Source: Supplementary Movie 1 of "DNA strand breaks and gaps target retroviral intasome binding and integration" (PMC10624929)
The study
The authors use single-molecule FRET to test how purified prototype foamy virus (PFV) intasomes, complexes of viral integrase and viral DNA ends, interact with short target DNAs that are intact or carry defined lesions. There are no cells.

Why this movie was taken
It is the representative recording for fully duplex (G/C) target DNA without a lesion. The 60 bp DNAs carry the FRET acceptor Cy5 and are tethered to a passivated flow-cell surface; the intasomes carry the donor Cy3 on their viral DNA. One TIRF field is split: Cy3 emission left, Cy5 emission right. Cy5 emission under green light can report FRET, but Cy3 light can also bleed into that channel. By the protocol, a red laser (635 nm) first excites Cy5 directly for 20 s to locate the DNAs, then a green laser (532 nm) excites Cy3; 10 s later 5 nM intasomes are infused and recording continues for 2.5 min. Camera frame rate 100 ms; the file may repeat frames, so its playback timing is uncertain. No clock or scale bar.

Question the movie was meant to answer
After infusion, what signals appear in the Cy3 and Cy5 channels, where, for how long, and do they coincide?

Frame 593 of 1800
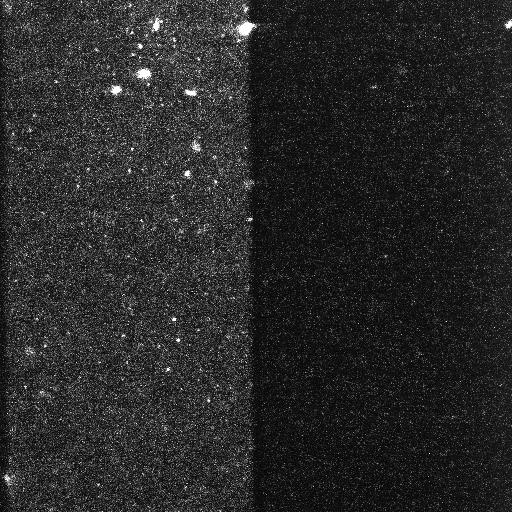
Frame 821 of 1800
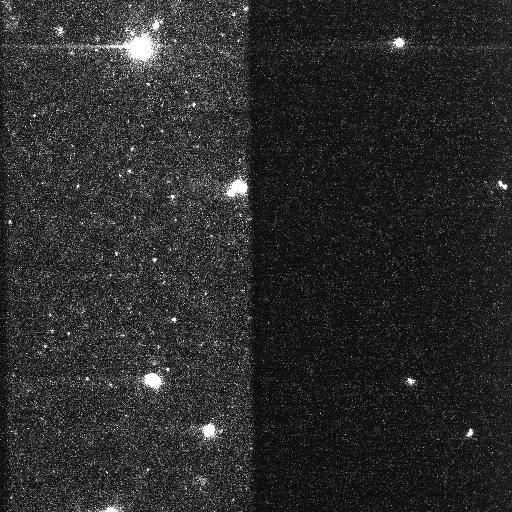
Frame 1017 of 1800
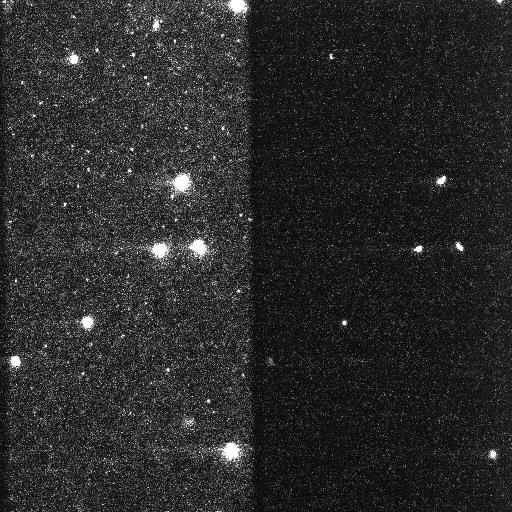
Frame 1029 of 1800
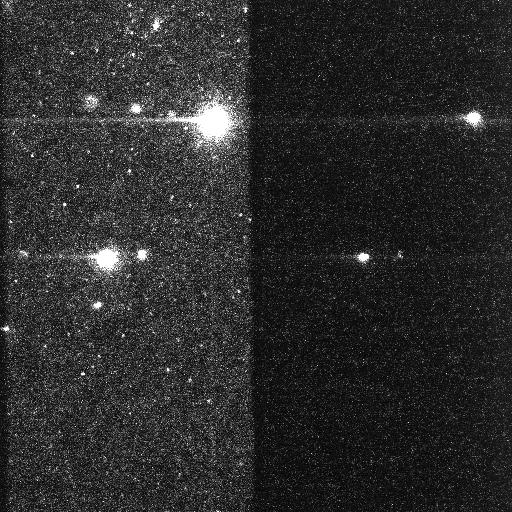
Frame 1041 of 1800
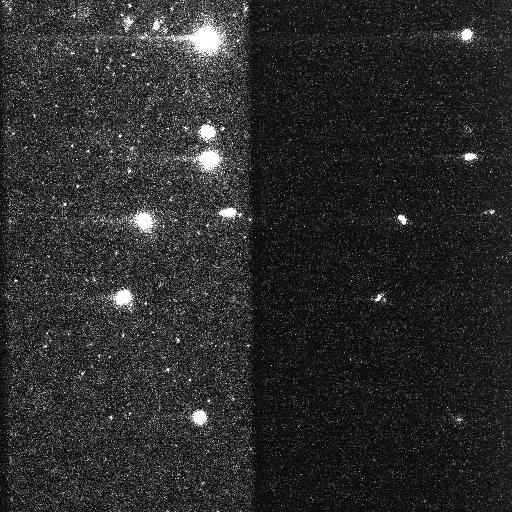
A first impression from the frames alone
One nominally intact DNA is captured four times. Seen: the same Cy5 position lights up with a Cy3 partner in four separate episodes (562-724, 1438-1447, 1603-1624, from 1783), with strong Cy5 each time. Each episode lasts about 1 to 16 s at 100 ms per frame, and long dark gaps separate them. About 1,100 targets are mapped, so four of about nine episodes on one target is hard to explain if all targets are alike. Known: the study compares intact with lesion-bearing DNA, and PFV intasomes favour bendable DNA. Inference: this molecule may carry an unplanned nick, gap or damage. Other options are two unresolved DNAs, one intasome that stays nearby and rebinds, or one that stays bound with a blinking dye.

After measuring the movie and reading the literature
One target spot lights up four times
One of 1,144 target spots in one movie switched on four times in both colour channels at one place, but the spot holds two DNAs, and the movie cannot tell repeated docking from a single bound complex whose dye goes dark, or show that the DNA was damaged.

What cannot be decided comes first. Separating a blinking donor from rebinding would need a duplex replicate, alternating red excitation or repaired DNA. None is available, and the indirect tests I could run were uninformative or partly against my first preference.

The observation is sound. On 1 of 1,144 Cy5 peaks in this movie, Cy3 and Cy5 switch on together four times, for 16.5, 1.2 and 2.4 s and for at least 1.5 s at the end. The dark gaps last about 71, 16 and 16 s, with both channels at background in all three. With aggregates masked and Cy3 required, 17 events fall on 12 peaks, four of them here. An earlier version of the detector gave no events at 1,000 random positions.

'One DNA' needs correction. Under red light the spot is elongated and bright; two Cy5 dyes 1.9 px apart fit much better than one. All four episodes centre on the lower dye, so neighbours taking turns is excluded.

The cause is untested. The first reader proposed that dark Cy3 would exclude blinking. It cannot, because a dark donor silences the acceptor. Of 558 immobile Cy3 spots away from DNA, 103 vanish for over 10 s and return. This shows that return needs no special DNA, but only 20 of 135 returns match in place and brightness, so most are poor models of one blinking dye.

FRET is 0.50-0.53 by spot fitting but 0.48, 0.38 and 0.44 by aperture. Similar values are not diagnostic: in movie 2 repeated events on one DNA vary by 0.05, random pairs by 0.06, and three other DNAs in this movie also show 0.40-0.45. The level is nearer the paper's duplex strand-transfer value (0.54) than its nick and gap values (0.15-0.23), which argues against a break at the usual site. The long first dwell is weaker evidence than I first thought, since one gap DNA also mixes a 17.4 s dwell with short ones. Aggregates passed close by at two of four onsets, a hint of delivery.

In the gap movie no high-FRET repeater is clear: 27 events on 26 DNAs.

The nearest paper is the source, which reports rare duplex events (n=46, N=552) and repeated binding on gaps. I viewed Figs 1-5, the review file, the description file and one page of the Reporting Summary; the supplementary figure PDF was not supplied. What is left as new is one clustered molecule. I hold linked episodes, by blinking or lingering rebinding, at about 60%, and hidden damage at about 15%.

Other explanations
1. Unplanned damage (about 15%). For: 4 of 17 events on one peak; gap DNAs in movie 2 also mix one long dwell with short ones (one DNA: 17.4, 1.8, 1.5, 1.8, 2.1 s), so the 16.5 s dwell does not exclude a lesion although mean capture lifetimes are 0.3-0.75 s. Against: E 0.4-0.5 versus 0.15-0.23 for a nick or gap at the designed site; damage nearer Cy5 stays possible. DNAs were gel and HPLC purified.
2. Independent captures of ordinary DNA (about 10%). For: Cy3 fully off in 3 of 3 gaps; two gaps of 16 s lie in the paper's 7-24 s range. Against: the count.
3. Intasome or dye stuck to the surface beside the DNA (about 10%). For: off-DNA repeaters exist. Against: E near 0.5 needs the dyes within about 6 nm (inference).
4. Other or unknown (about 5%).
Rejected: two DNAs taking turns (4 of 4 episodes on the lower dye); bleed-through in episodes 1-3 (Cy5 about equal to Cy3; bleed-through is about 0.06 in the paper).
Suggestive only: an aggregate was within 11 px at 2 of 4 onsets (near 1603 and at 1783); 11% of random frames have one within 10 px. This would favour delivery and rebinding.

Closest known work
Nearest, opened: PMC10624929 (the source). Same: rare high-FRET events on duplex, and repeated binding on gap DNA (about 6 per molecule). Left as new: only that, in this duplex movie, one Cy5 dye carries 4 of 17 events; the cause is untested.
PMC4848512 (opened, passages): PFV intasomes on long DNA search often and integrate rarely; nothing on repeats at one short DNA in the passages read.
PMC13020977 (opened, passages): cites 100-300 searches per integration and suggests breaks or gaps may explain rare productive sites, close in idea to the damage reading; no single-molecule case in the passages read.
PMC6333793 (not opened, abstract only): PFV intasome aggregation.

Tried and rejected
Unmasked Cy5 threshold: random positions gave as many events as DNAs (57 of 1,000 positions vs 60 on 1,144), so dropped; masking gave 0 on random. The movie 2 listing crashed and was rerun with a revised detector. First blink survey lacked gap-background checks, replaced. A DNA at x 312, y 364 scored three events by threshold splitting; its trace is one on-period.
Withdrawn from my first draft: that equal E across episodes points to one dye, and that a 16.5 s dwell argues strongly against a lesion. The added tests did not support either.
Saturation: 6% of core red pixels, so red amplitude is a lower bound.
Could not be run: a replicate duplex movie, repair or ligase treatment, alternating red excitation, bleaching steps.

